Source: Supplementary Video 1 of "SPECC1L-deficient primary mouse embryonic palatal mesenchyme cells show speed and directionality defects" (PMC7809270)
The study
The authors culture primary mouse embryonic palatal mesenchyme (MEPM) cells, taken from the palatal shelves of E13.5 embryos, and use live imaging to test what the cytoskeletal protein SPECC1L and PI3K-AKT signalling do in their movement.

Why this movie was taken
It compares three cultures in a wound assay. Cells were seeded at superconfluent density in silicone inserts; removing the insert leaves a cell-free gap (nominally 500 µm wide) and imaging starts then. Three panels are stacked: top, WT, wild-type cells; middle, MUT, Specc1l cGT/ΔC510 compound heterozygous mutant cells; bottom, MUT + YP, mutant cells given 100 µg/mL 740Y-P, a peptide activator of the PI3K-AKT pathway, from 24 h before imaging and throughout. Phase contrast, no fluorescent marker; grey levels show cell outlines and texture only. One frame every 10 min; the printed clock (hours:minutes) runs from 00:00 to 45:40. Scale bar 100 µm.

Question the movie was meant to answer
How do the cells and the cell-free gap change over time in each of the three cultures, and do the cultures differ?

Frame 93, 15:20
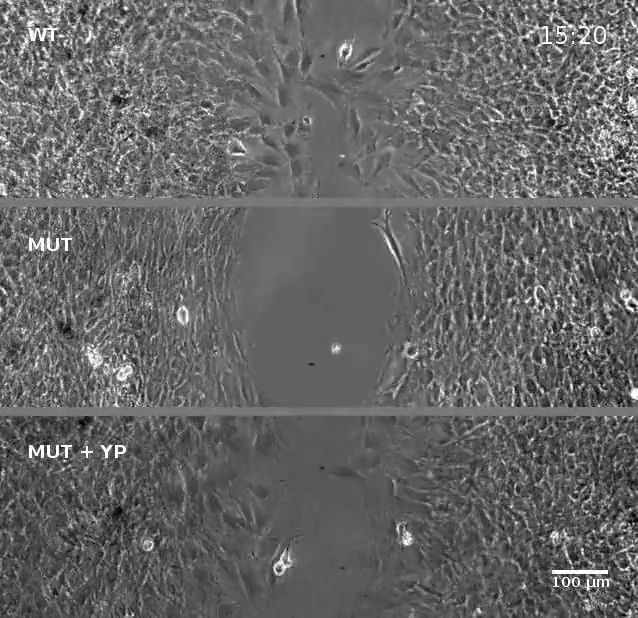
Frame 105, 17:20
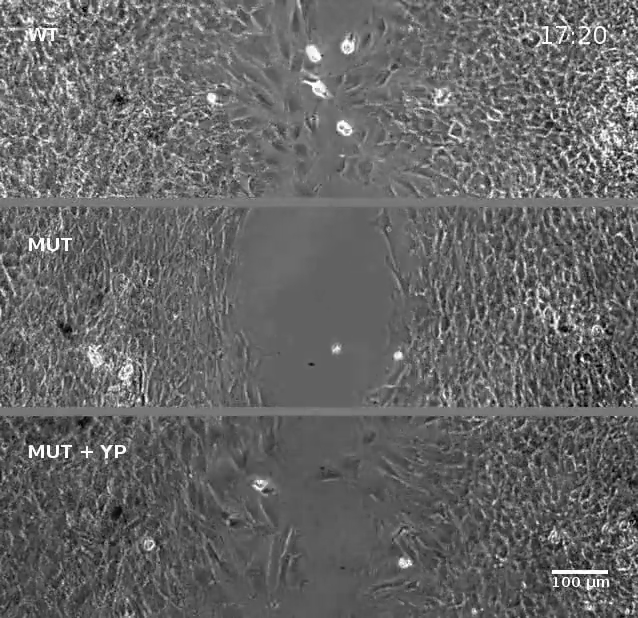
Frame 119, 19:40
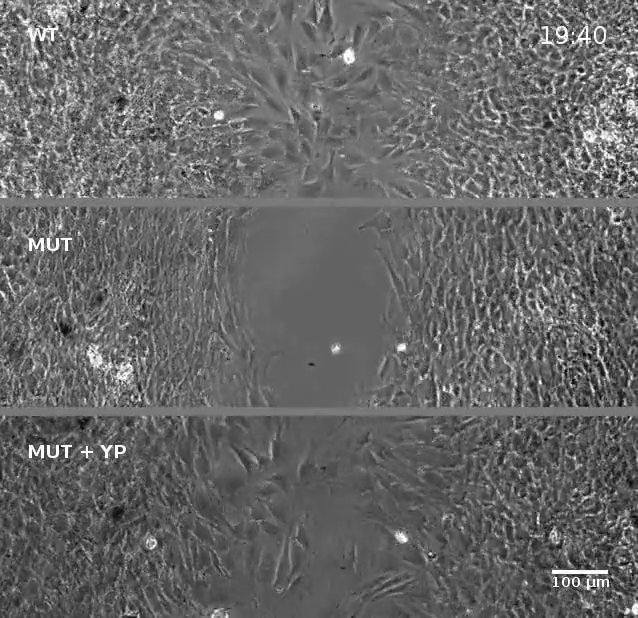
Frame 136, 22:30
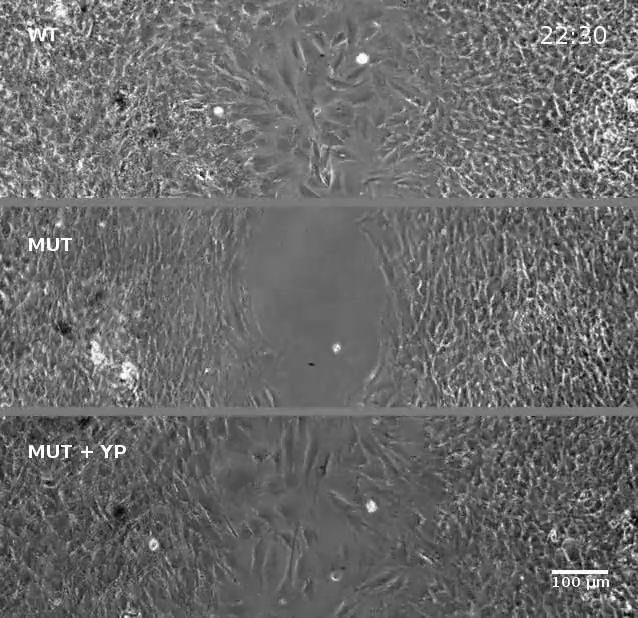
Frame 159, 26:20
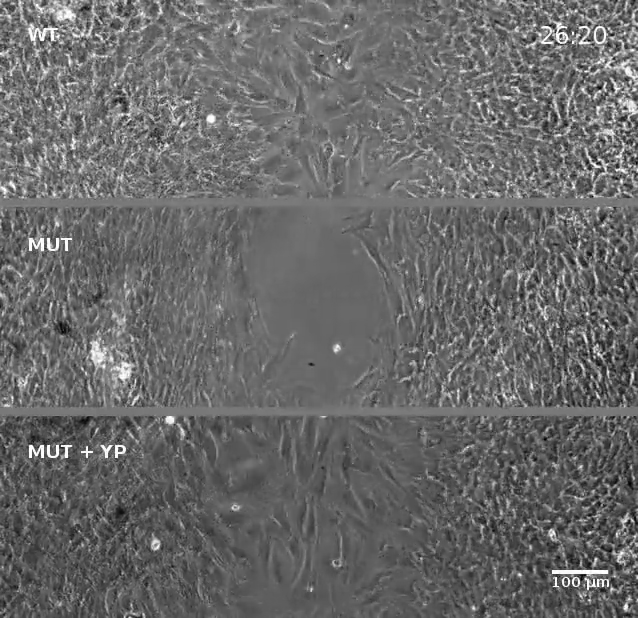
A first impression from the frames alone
Untreated mutant closure is biphasic: a long slow phase, then about threefold faster once the opening becomes a closed, rounding hole. The widths estimated in the notes are about 270 µm (15:20), 230 µm (26:20), 210 µm (32:00), 162 µm (35:40), 140 µm (38:20), 110 µm (41:10) and 60-80 µm (43:10). That is roughly 3-4 µm/h until about 32:00, then about 8-15 µm/h. The mutant defect is therefore not a fixed low speed. The speed-up follows the change from two separated edges to one continuous curved rim. Inference: curvature-dependent rim contraction, convergence of fronts from all sides, slow recovery of migration or late density build-up could each release the block. An endpoint closure measure would hide this switch.

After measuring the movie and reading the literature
Mutant gap edge speeds up late, cause unknown
In the one mutant culture filmed, the edge of the gap moves inward about twice as fast in the last hours, while the open area is filled at a nearly steady rate; the change comes hours after the gap becomes a hole, it is patchy, and its cause was not tested.

The cause of the late speed-up cannot be tested here: there is one mutant opening, no actin or myosin signal, no perturbation, and only a cropped view.

The first reader saw the mutant gap narrow slowly and then about threefold faster once it became a rounding hole. I segmented the opening in all 275 frames at three thresholds. At 3 of 3 the largest circle that fits inside shrinks at 3.1-3.3 µm/h and then 7.0-8.4 µm/h, with the change at 35.5-37 h. So the speed-up is present, smaller and later than stated.

Is it just what a shrinking hole looks like? An edge moving at one speed should shrink such a circle at one rate. All 12 constant-speed forecasts close too late, at 45.5-58 h against the observed 42.5-44.2 h. The edge does move faster late, and I withdraw my earlier view that geometry explains most of it. The open area, however, falls along a nearly straight line (R2 0.993-0.997); that alone reproduces the break fully at one threshold and partly at two. Steady area loss has been reported for fibroblast gaps in 3D tissue and for epithelial gaps.

The proposed trigger, a rim becoming continuous, fits poorly. The break comes 3-10 h after the opening leaves the borders of the crop, and the late advance is patchy: strong at upper left and bottom, little changed at left. Curvature-driven pulling remains possible, since it too gives steady area loss in a closed hole.

Cell division returns before the break. No round-ups were detected near the rim between 16:10 and 31:20; 11 that look like divisions followed at 31:30-41:30. In one case daughters extend into the hole where cells had lain along it. But the local test is split: the edge near a division outpaced the rest afterwards in 7 of 11, yet that lead had grown in only 5 of 11; the mean lead beats random sites (p 0.015) with one large event at the closing bottom end. Round-ups also rise late in the other two panels, so they do not mark the mutant.

Against a mutant switch, wild type also steepens, though the treated panel does not, and the paper's mean over 29 fields has no late upturn to 40 h (Fig. 3g). The paper plots the full course, so its curves are not an endpoint measure, though its front speeds use only 1-15 h.

Verdict: seen in one opening, a late twofold edge speed-up at steady area loss; mechanism untested; a new instance of known gap closing.

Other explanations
1. Curvature-driven rim pull (about 25%, raised from 10%). For: smooth concave rim with arc-shaped cells; for a closed hole, speed proportional to curvature gives steady area loss. Against: area loss was about the same while the edges were near straight; break 3-10 h after the opening leaves the crop borders; uneven, with little change at left. When the real rim became continuous lies outside the crop, and no contractility marker exists.

2. Culture-wide recovery with time (about 15% as sole cause). For: round-up counts per 5 h from 25 h on are MUT 2, 8, 10, 15; WT 2, 8, 11, 17; YP 5, 5, 14, 12; the paper's mutant motility mean drifts up after about 30 h. Against: the paper's mean confluency has no upturn to 40 h; far-field motion here does not rise.

3. Segmentation (about 10%). Faint lamellae at 22-32 h could hide earlier progress and exaggerate the break. Against: all three thresholds break at 35.5-37 h. Image jumps at frames 121 and 250 in all panels are under 1 px shift and not at the break.

4. A mutant-specific block being released: not supported. WT steepens too (7.3 to 13.1 µm/h), YP slows (10.7 to 7.4), one field each.

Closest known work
Nearest opened: PMC4799373 (passages): 3T3 fibroblast gaps in 3D tissue close at a constant area rate until shut, with cells aligned along the edge and no purse string; in its 2D gaps inhibiting contractility sped closure. Same: mesenchymal cells, edge-parallel cells, steady area loss. Different: 3D collagen.

PMC4510701 (passages): epithelial gaps lose area near-linearly whatever their shape, and hole-like edges move faster the stronger the curvature. Different: epithelium, actomyosin cable measured.

PMC7809270 (source, opened): same assay, averaged curves only.

PMC4208362: abstract opening only; front speed depends on motility and proliferation.

Left as new: only that one 2D mutant palatal mesenchyme opening behaves this way, with rim divisions returning beforehand.

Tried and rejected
My first reading, that geometry alone makes most of the speed-up, was withdrawn after 12 of 12 constant-speed forecasts failed. Single-row widths differ with height. Contour-length-normalised speed was inflated by ragged texture. Edge speeds above about 20 µm/h at the end come from vanishing or splitting masks. Area slope changes near 25-29 h differ in sign between thresholds. Division as cause: 5 of 11 before/after, so not claimed. The frame-257 round-up is debris and the frame-190 pair is one cell.

